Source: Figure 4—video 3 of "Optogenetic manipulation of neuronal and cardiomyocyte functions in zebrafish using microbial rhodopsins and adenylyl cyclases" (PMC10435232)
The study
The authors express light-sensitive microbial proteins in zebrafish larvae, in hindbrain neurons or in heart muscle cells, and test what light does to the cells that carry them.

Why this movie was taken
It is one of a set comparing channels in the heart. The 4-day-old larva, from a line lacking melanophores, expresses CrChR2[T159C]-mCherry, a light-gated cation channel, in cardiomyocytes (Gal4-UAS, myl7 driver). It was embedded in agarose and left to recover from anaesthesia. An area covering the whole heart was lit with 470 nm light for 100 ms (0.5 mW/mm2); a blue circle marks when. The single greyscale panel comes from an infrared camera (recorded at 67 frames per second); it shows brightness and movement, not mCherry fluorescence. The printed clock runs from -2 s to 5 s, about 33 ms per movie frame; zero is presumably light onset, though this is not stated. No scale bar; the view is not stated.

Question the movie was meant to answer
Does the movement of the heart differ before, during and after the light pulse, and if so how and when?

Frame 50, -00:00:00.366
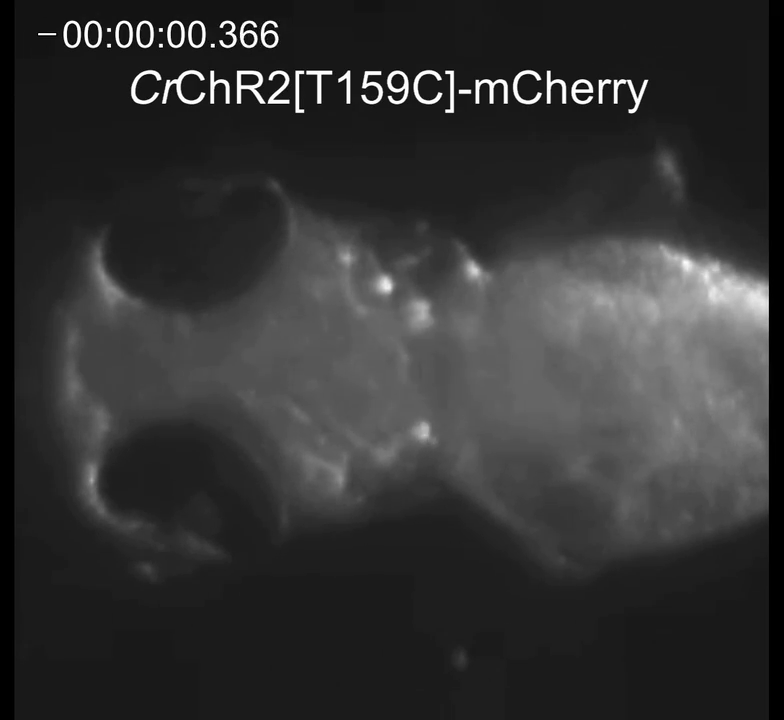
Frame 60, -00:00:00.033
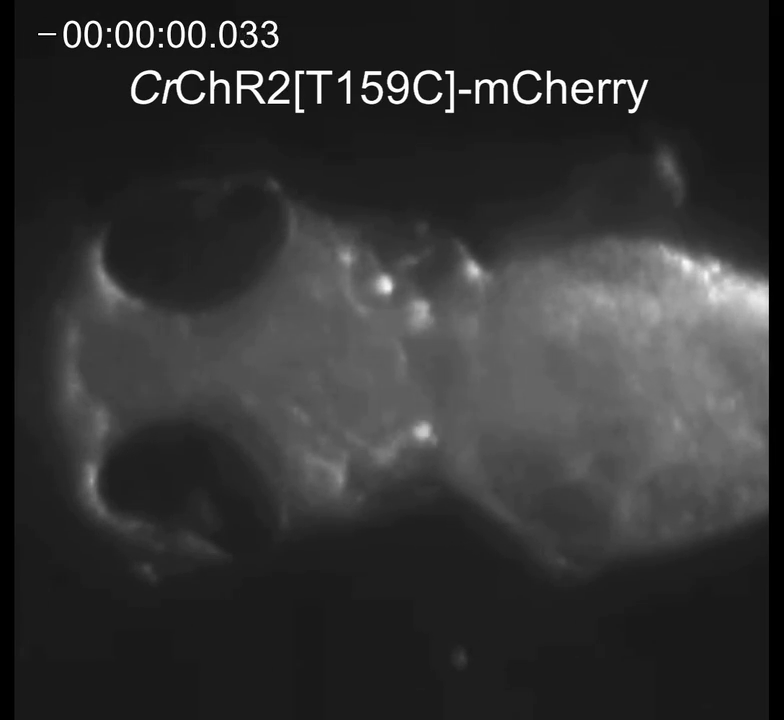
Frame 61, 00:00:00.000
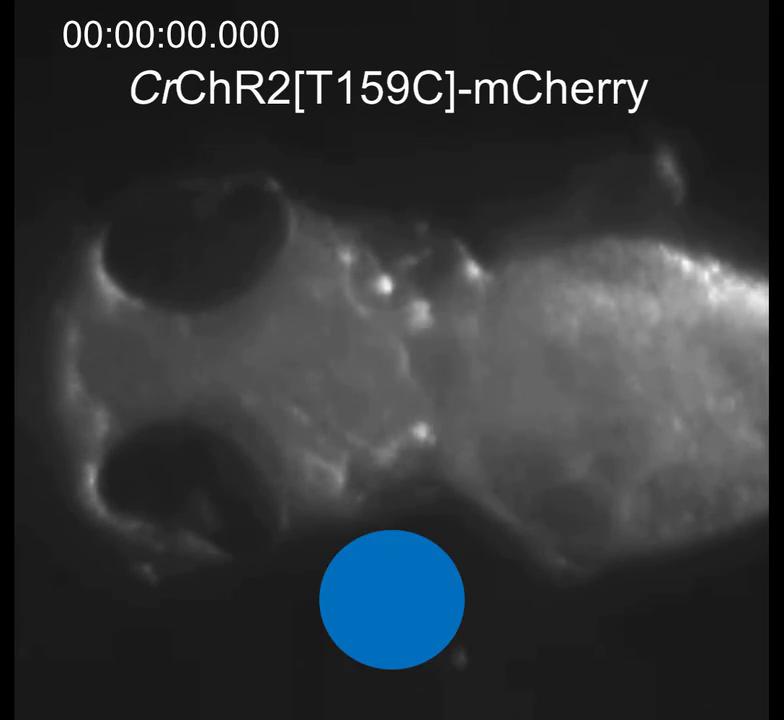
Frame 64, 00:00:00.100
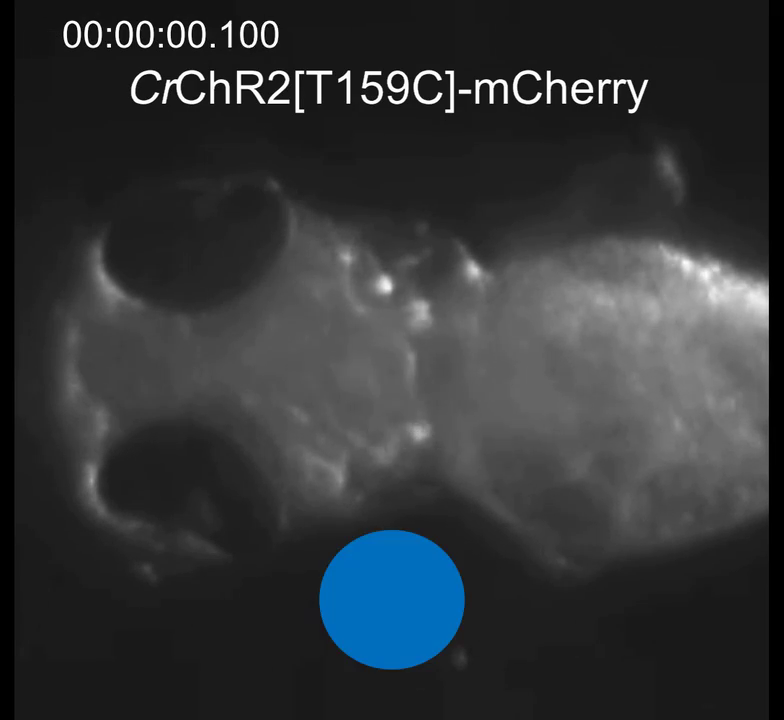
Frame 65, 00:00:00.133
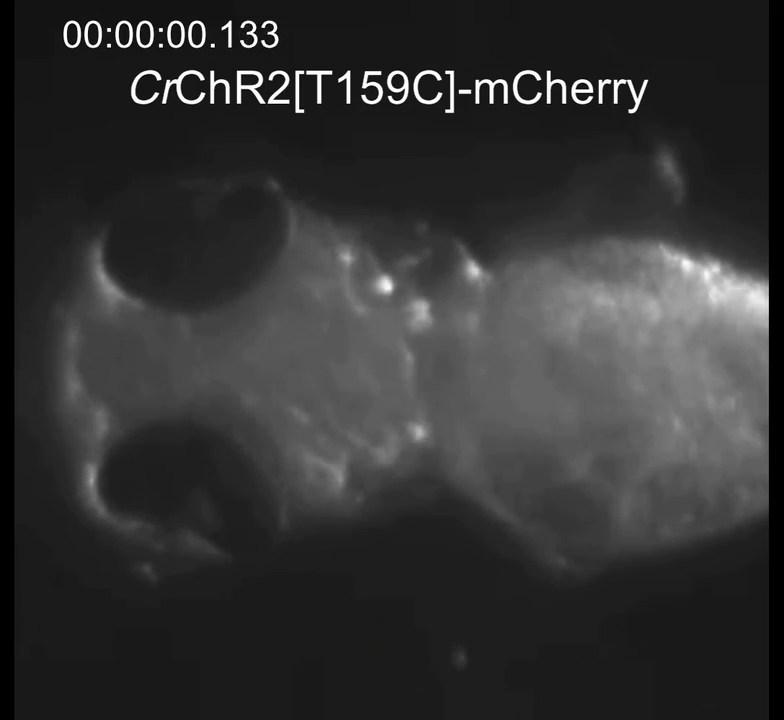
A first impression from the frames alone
The light cuts short a beat already under way, and the premature contraction is still full-sized. Seen: the outward stroke starts on schedule at light onset. The wall begins to withdraw by 0.10 s, nearly 0.1 s ahead of its usual timing, at close to normal return speed, and is fully withdrawn by about 0.23 s. Established: ventricular excitation normally waits for atrioventricular delay, and brief optogenetic depolarization can trigger heart beats. Inference: the channel fired the underlying, probably ventricular, cardiomyocytes directly, removing the atrioventricular delay for one beat. The normal end position suggests that cells excited this early could still contract fully. The background does not predict this mixture of a natural filling stroke and a light-timed contraction.

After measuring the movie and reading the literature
Light made one heartbeat contract too early
In one recorded trial, a 100 ms flash given as a heart chamber was filling was followed by its wall pulling in about 0.09 s too early, over a distance about a fifth shorter than usual, and the next beat was missing.

The decisive tests could not be run: there is no voltage or calcium record from this fish, no channel-negative movie, no set of pulses at different phases, and no second trial. What follows is one lit beat, in one fish, against 19 unlit beats.

The clearest moving structure in this 4-day-old heart is a wall in front of the yolk. It swings out quickly, stays out, then draws in, every 321 ms before the light, with a scatter of about 4 ms.

The reader was right about timing. The outward stroke at light onset is on schedule. The wall then stays out for only 102 ms, against 190 ± 8 ms (range 172-210) in 19 other beats, none of which is as short. It leaves the range of the others by about 0.05 s and is 12.5 SD away at 0.15 s. Three row bands agree, and no frames are repeated there.

The reader was wrong that the contraction is full-sized at near-normal speed. The end position is normal (406.5 against 406.9 ± 0.4 px). The stroke is 11.2 px against 14.0 ± 0.5, and peak inward speed is the lowest of all beats, 2.35 against 3.1-4.05 px/frame.

My best inference, about 60%, is that the channel directly activated the filling chamber ahead of the conducted signal. That the chamber is ventricular is also inferred: after the pause, a lower region brightens and then drops as the wall jumps outward, which fits an atrium filling a ventricle. Loss of atrioventricular delay is untested. The slower, smaller withdrawal equally suits a tonic, channel-driven contraction, and the lower region also changes early, so disturbed filling stays open.

The other movies give 0 of 5 convincing repeats. In GtCCR4 the light met a wall already drawing in; the rest are too weak, duplicated or irregular.

The source paper already plots the response: Fig 4B shows the drop, slow rise and rebound. Its 112 ms arrest latency is close to the half-withdrawal time here, though another of its panels shows a far wider spread. It proposes depolarisation and calcium-driven contraction, but the passages I read do not mention a shortened beat. The nearest paper, PMC6304430, already shows light-evoked beats and depolarised arrest in zebrafish hearts, and pauses after optical pacing are known in mice. What remains is a measured single example of a known kind. Whether 'arrest latency' depends on beat phase is a question, not a finding.

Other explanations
1. Graded, tonic contraction from sustained channel current or calcium entry, without a premature action potential (about 20%). For: slower, smaller withdrawal; the wall stays in until about 0.57 s; the paper proposes sustained depolarisation or block. Against: the wall was already creeping out by 0.3 s. 
2. Light disturbed the other chamber, so filling stopped or the neighbour pulled the wall (about 15%). For: the lower region brightens early in the lit beat (96.9 against 92.1 ± 0.8, lag +3) and then falls when it normally rises (91.2 against 96.3, lag +7). This also fits simultaneous activation or mechanical coupling. Against: passive recoil need not reach the normal withdrawn position. 
3. The tracked wall is atrial (about 30%, a separate axis). For: view, mirroring and chambers are unlabelled. Against: the first event after the pause is an outward jump, unlike an atrial wall starting a sinus beat. 
4. Chance irregularity or imaging artefact (<2%). Against: dwell SD 8 ms; no duplicated frames; no flash seen in the crop. 
5. Light effect without the channel (about 3%): siblings 0% arrest, wall timing not shown.

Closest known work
Nearest: PMC6304430 (opened). Brief 10 ms pulses elicit action potentials and pace GtACR1 zebrafish ventricles; sustained light arrests them depolarised. Same: light-triggered zebrafish ventricular excitation and depolarised arrest. Differs: anion channel, isolated adult hearts and 21 dpf larvae, repeated pacing. What is left as new is only the wall-motion description of one early, truncated beat in a 4 dpf CrChR2 larva. 
PMC8733579 (opened): review; Arrenberg 2010 paced 4 dpf ChR2 zebrafish by pulsing the sinoatrial ring. Differs: pacemaker target. 
PMC10509767 (opened): optogenetic pacing in mice followed by a compensatory pause. Differs: mouse, ECG, pulse trains. 
PMC6481051 (opened): only its citation of Zaglia 2015 (ChR2 extrasystoles, by title) is relevant; that paper was searched for and not found. 
PMC10435232 (source, opened): trace and arrest latency as above.

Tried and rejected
Fully compensatory pause (pacemaker not reset): the resumed stroke (0.597 s) is 65 ms before the second predicted slot (0.662 s) and 26 ms before the time extrapolated back from later beats (0.623 s). One trial cannot separate reset from chance. Chamber identity from left-right position: view and mirroring unknown. GtACR1 as a negative control: its last beats before the light were already irregular. Brightness near the yolk: slow drift only. Replication in five other movies: 0 of 5 convincing.

